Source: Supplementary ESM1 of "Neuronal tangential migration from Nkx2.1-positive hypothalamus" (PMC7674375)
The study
The authors use a genetic reporter in mouse embryos to find where cells that come from the Nkx2.1-expressing part of the developing hypothalamus end up, comparing the reporter with NKX2.1 protein in fixed sections at several ages.

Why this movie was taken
Fixed sections cannot show cell behaviour over time, so living tissue was filmed. The sample is an organotypic explant of neural tube from an E10.5 Nkx2.1cre/+; tdTomatoflox/+ mouse embryo, cultured on a membrane at 37 °C and 5% CO2. Red is tdTomato, which marks cells that express Nkx2.1 or descend from cells that did, even if they have since stopped expressing it. A single panel shows red fluorescence only, as a maximum projection of all confocal planes. Images were taken every 20 min for 18 h. No clock or scale bar is visible in the two frames checked, and the structures are not labelled.

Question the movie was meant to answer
What do the tdTomato-labelled cells do over time, and does their distribution in the explant change?

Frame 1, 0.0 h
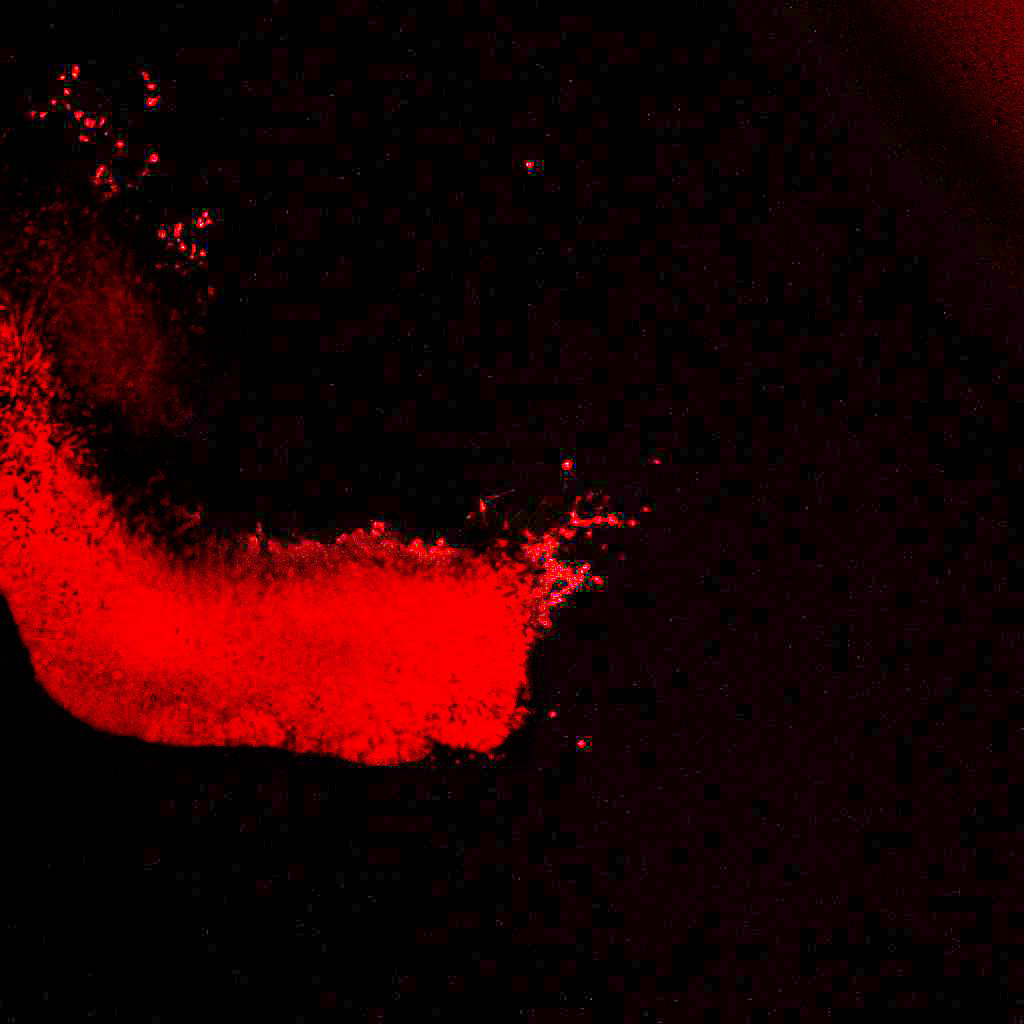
The forebrain neural tube contains a continuous territory of Nkx2.1-lineage cells, probably mostly prospective basal hypothalamus, bordering tissue of other origin. From other work, Shh from the prechordal mesoderm under the forebrain, and later from the hypothalamic neuroepithelium itself, induces and patterns this ventral region (PMC4285088), and Nkx2.1 is expressed widely in the hypothalamic basal plate from early stages, with a thin alar strip as well (PMC9944059). Progenitors there divide at the ventricular surface, and newborn neurons move outward to settle locally or migrate away. Cre removes the stop cassette permanently, so tdTomato reports ancestry rather than current NKX2.1 and keeps marking cells that switch the gene off and leave. The explant tests whether such cells cross the boundary or whether the domain simply grows or deforms as a whole.

At the start, most labelled cells are packed into a bent, coherent band, too bright in projection to resolve individuals. One side is smooth, probably a free tissue edge, while the opposite side is ragged, with cells protruding toward the unlabelled area. A loose cluster extends from one end, and small groups of labelled cells lie well away from the band, near a dimmer patch that may be deeper tissue or a weaker recombined domain. These outliers could be early emigrants, sporadically recombined cells or cells dislodged in dissection; a single frame cannot distinguish them.

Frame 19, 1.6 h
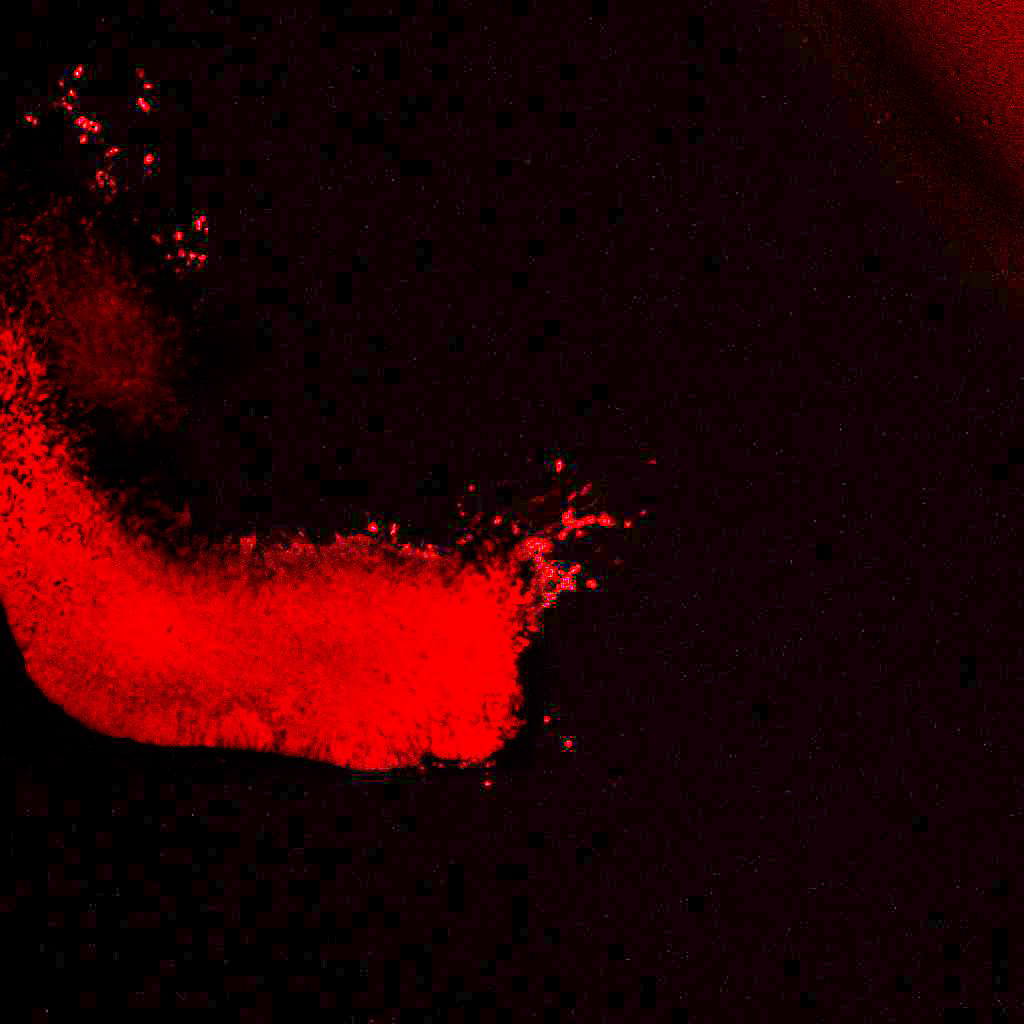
The labelled domain holds together as an epithelium while a few cells at its ragged border begin to loosen and change position. The band barely changes in size or outline, as expected if adherens junctions still bind the progenitors and 1.6 h is too short for division to enlarge it noticeably.

Near the loose cluster, an elongated cell with a thin process gives way to several separate, compact cells slightly farther into the unlabelled area. This fits early detachment and crawling, with the process probably exploring ahead of the cell body, but cells rounding up after dissection could look similar. Another cell appears just outside the smooth margin late in the interval, perhaps shed from the tissue.

The distant groups keep their general arrangement with small individual shifts, so they do not yet show directed migration. The band's end and nearby isolated cells shift slightly together, which suggests settling or mild contraction of the explant rather than each cell migrating.

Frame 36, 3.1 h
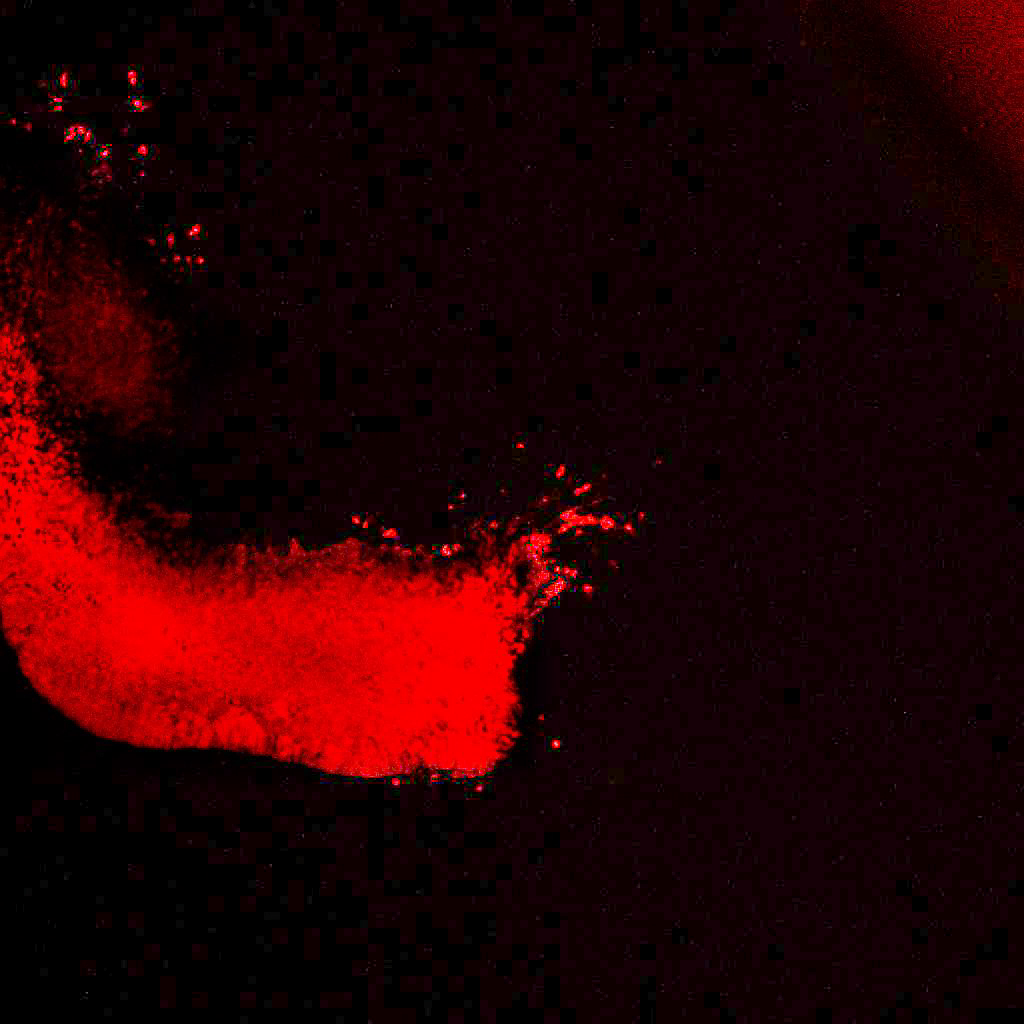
Single cells keep rearranging at the ragged border of the Nkx2.1 lineage while the main epithelium stays cohesive. The band's shape and width are almost unchanged, so neither growth nor bulk spreading is moving its boundary yet.

The clearest change is around the loose cluster: a labelled cell appears by about 2.1 h beyond the cluster's inner side and remains there, while the outermost cells hold or slightly extend their lead even though the band drifts the other way. This fits slow, individual crawling, probably driven by protrusion and changing adhesion, but the new cell could also have risen into the imaged depth. The cluster's branched chains persist, so most of its cells remain in contact.

Another compact cell settles just outside the smooth margin from about 2.6 h, which more likely reflects shedding than migration. The distant groups shift roughly with the band, making sample drift a better explanation than the contraction suggested earlier; they show no clear directed migration of their own.

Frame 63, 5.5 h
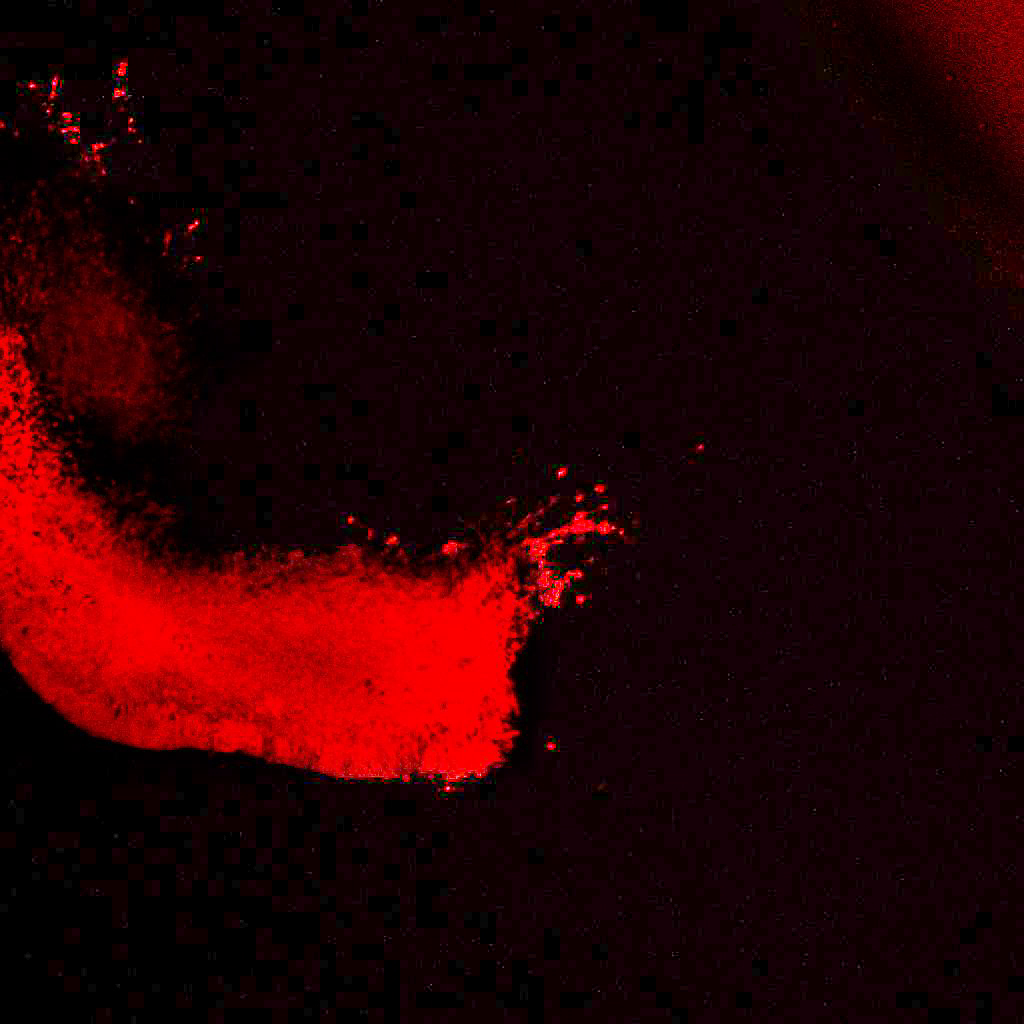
Individual cells of the Nkx2.1 lineage are now moving independently of their epithelium. The outermost faint cell beyond the loose cluster begins to advance at about 3.3 h, gathers speed after about 4.3 h, and by 5.5 h has gone about four cell widths into the unlabelled area. The cluster's leading branch holds or pulls back slightly, so shared drift cannot explain this advance. It fits active crawling, probably cycles of protrusion and actomyosin-driven forward movement of the cell body, although a weakly attached cell could also be carried by fluid.

Behind it, cells near the band line up in a thin chain, while the cluster's lower part becomes more compact. Cell contacts may therefore be reorganising rather than simply dissolving.

Many distant cells have become elongated, and the farthest group shifts away from the nearly stationary band. Drift alone, favoured earlier, no longer accounts for them; local migration or deformation of their surrounding tissue could. The band keeps its outline, so its boundary is still not expanding. The main cell outside its free end hardly moves, consistent with shedding.

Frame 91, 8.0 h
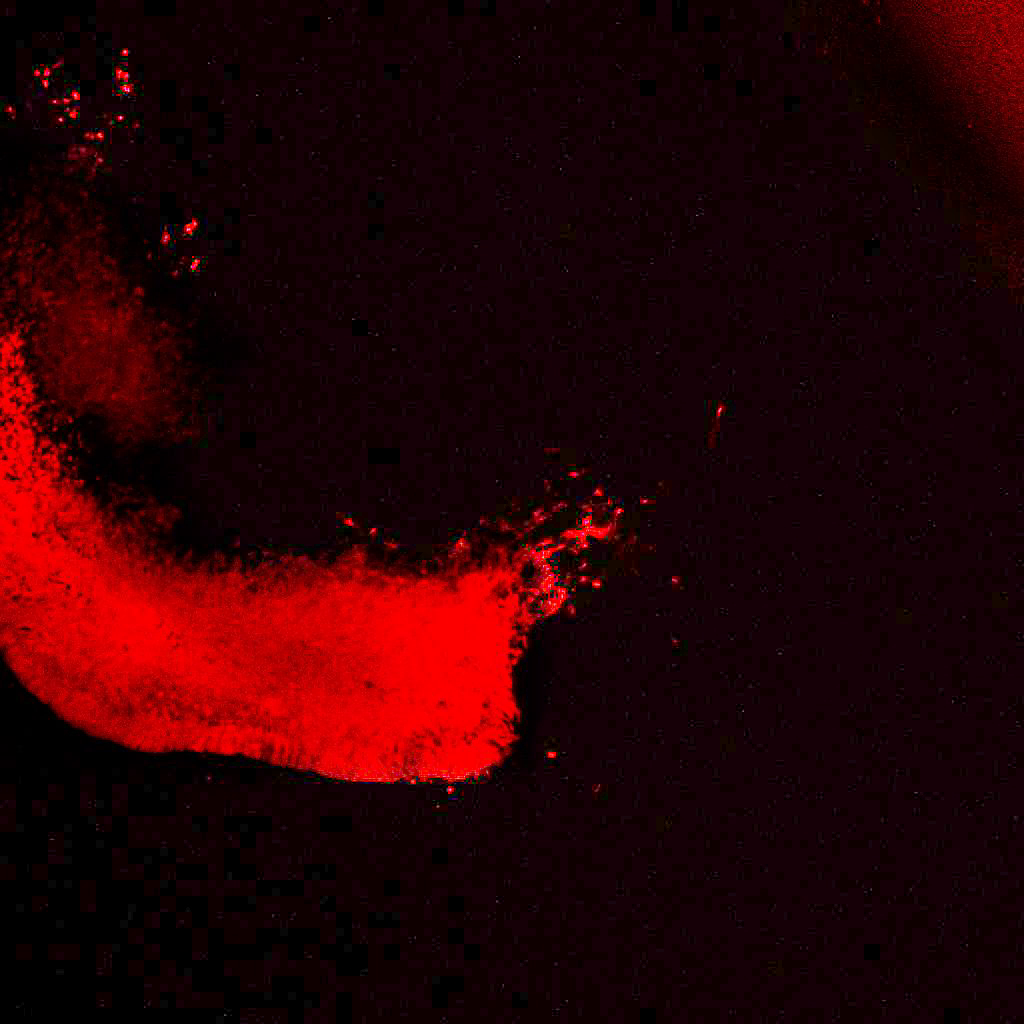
Labelled cells are now dispersing singly from the loose cluster, while the neuroepithelium they came from stays cohesive. The leading cell keeps advancing in small steps to about 7.3 h, makes a larger one by 7.6 h, and by 8.0 h is elongated, with its bright body in front and a dim tail pointing back toward the cluster. The band hardly moves, and this polarised shape favours active migration over the fluid transport considered earlier. Probably the body has surged forward while its rear process has not yet retracted, though the tail could be an axon.

Other separate cells become faintly visible beyond the cluster from about 5.8 h. One moves obliquely outward after about 7 h, so the cells are not all following one path. The cluster loosens at its outer edge but keeps its branched core, so some contacts persist.

The farthest distant group shifts outward by about one cell width, while the nearer group holds its place. The dim patch beside them starts to brighten and its inner edge to spread, so this part of the labelled tissue is changing too, by migration, stretching or rising reporter. Cells outside the smooth margin stay nearly still.

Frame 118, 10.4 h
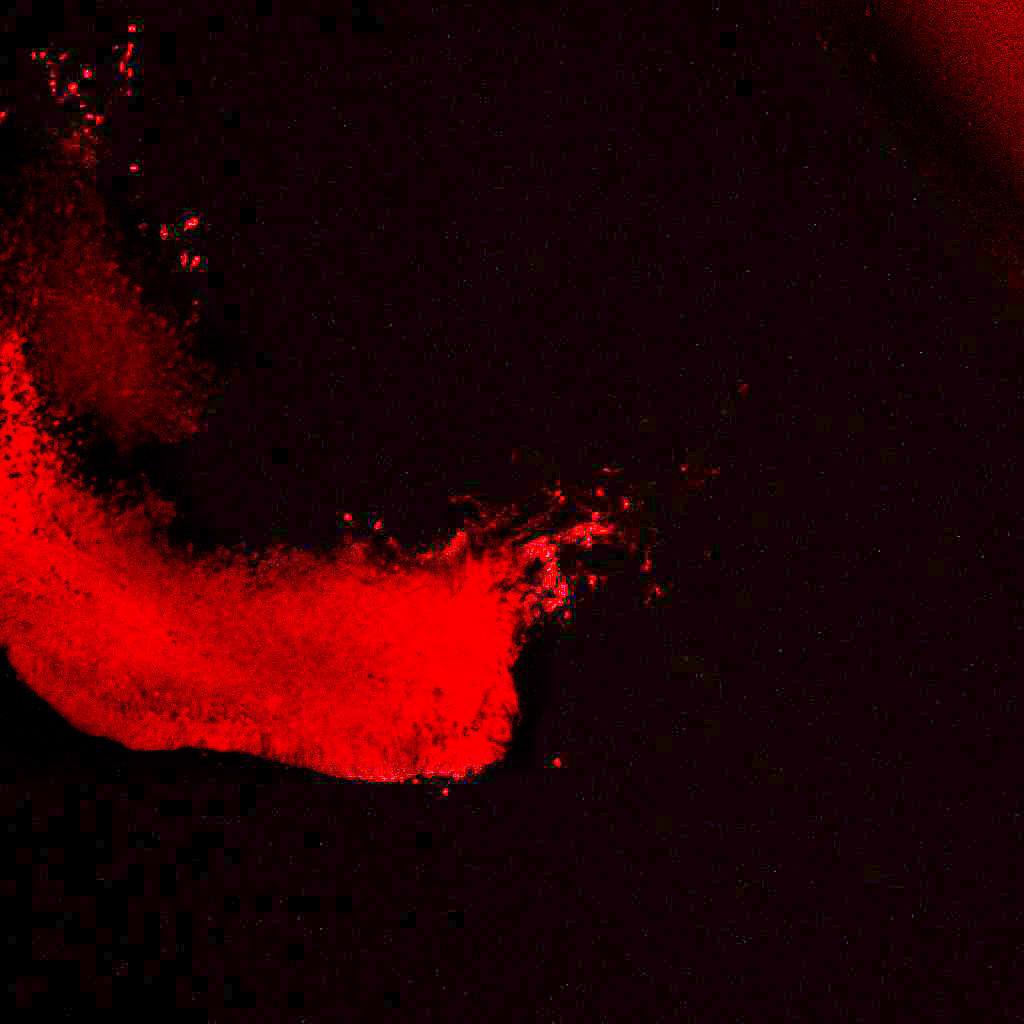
Nkx2.1-lineage cells keep leaving the loose cluster by intermittent crawling, and a second group now follows the leader. The leading cell loses its dim tail by about 8.5 h, stays almost in place until about 9.1 h while its body divides briefly into two parts and rejoins, then advances again with a shorter trailing process, most clearly by 10.4 h. A pause with rear retraction before the next advance fits a crawling cell pulling in its trailing process, and makes the axon suggested earlier less likely.

Behind it, faint cells move outward from the cluster's tip in roughly the same direction. Another detached cell drifts back toward the cluster, so detachment does not commit every cell to one outward path; local adhesion or guidance may differ. Slender cells or processes also extend along the ragged border beside the cluster.

The farthest distant group continues outward while the nearer group stays put. The dim patch keeps brightening and its inner edge spreads about one more cell width, so labelled territory is widening there as well, although tissue deformation or rising tdTomato remains possible. The main band keeps its outline, so spread from it still comes from individual cells rather than expansion of the epithelium.

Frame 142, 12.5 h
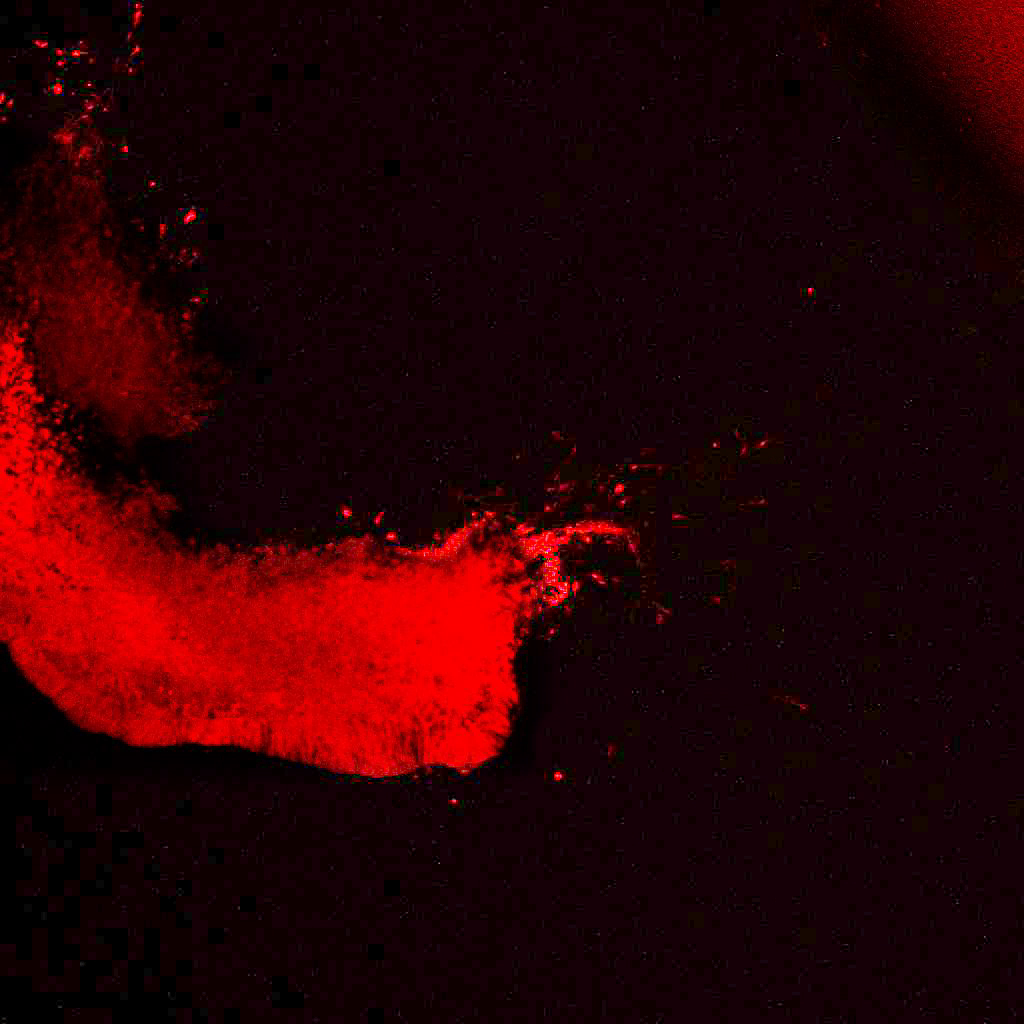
Nkx2.1-lineage cells are now dispersing from the loose cluster along several diverging routes. The leading cell has entered its most sustained run so far: it covers about eight cell widths between 10.4 and 12.1 h without a visible pause, then roughly doubles its step to between two and three cell widths in the last 20 min. Such persistent travel suggests it has found a favourable substrate or a stable polarity. The second group follows by a separate path with slender, elongated cells. A third cell, first clear near 11 h well to the side, moves outward and lengthens; its origin is uncertain. This spread fits independent crawling, perhaps steered by local contacts, without a single shared cue. With only the lineage visible, the substrate could be unlabelled tissue or the culture membrane.

The cluster's outer arm draws into a continuous curved strand, so neighbouring cells or processes probably remain attached as they extend. Fine striations perpendicular to the band's smooth margin become clearer, consistent with radially elongated neuroepithelial cells, although gaps or unlabelled cells could contribute.

The farthest distant group keeps edging outward, and a faint labelled strip brightens between it and the dim patch, so the two are becoming connected. The main band's overall outline holds.

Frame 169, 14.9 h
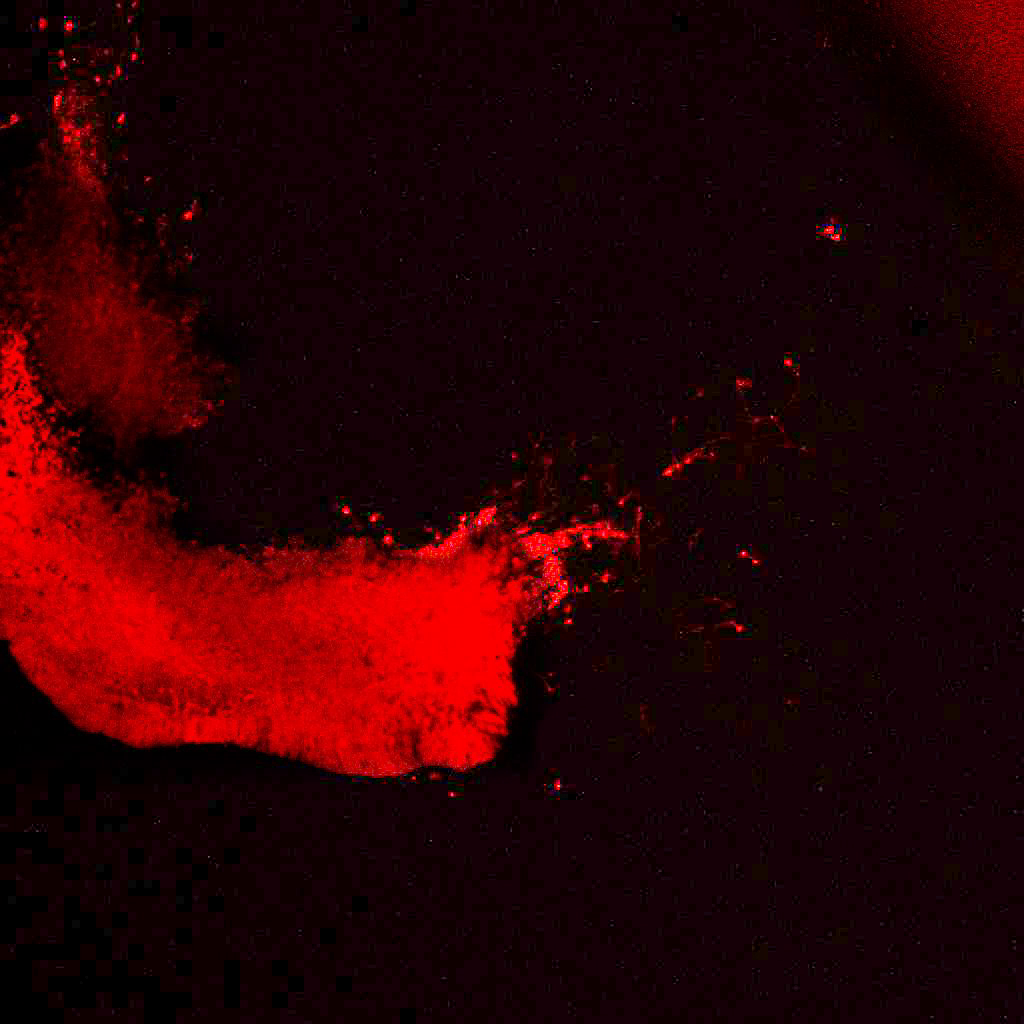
Dispersal of the Nkx2.1 lineage continues, with individual cells switching between travel and rest. The leading cell advances until about 13.0 h, then nearly stalls. From about 13.3 h it is brighter, and by 14.9 h it has split into several close spots; spreading, division or early fragmentation are all possible.

Behind it, the second group keeps moving outward. At about 14.0 h, a thin process reaches from the cluster side toward this group, and a cell body then creeps along the same line. This fits a leading process that finds a path before the nucleus and cell body follow, as in migrating neurons elsewhere (PMC7490296), though the cell's identity is unknown. On a diverging route, another cell leaves the tip of the cluster's curved strand at about 12.6 h and moves steadily outward, trailing a slender process. The third cell noted earlier stays in place and fades, so its outward movement was not sustained.

The farthest distant group keeps shifting outward, and the labelled tissue beside it draws into a narrow, brightening tongue that now joins it to the dim patch, consistent with chain migration or tissue stretching. The neuroepithelium and the cluster's core stay cohesive.

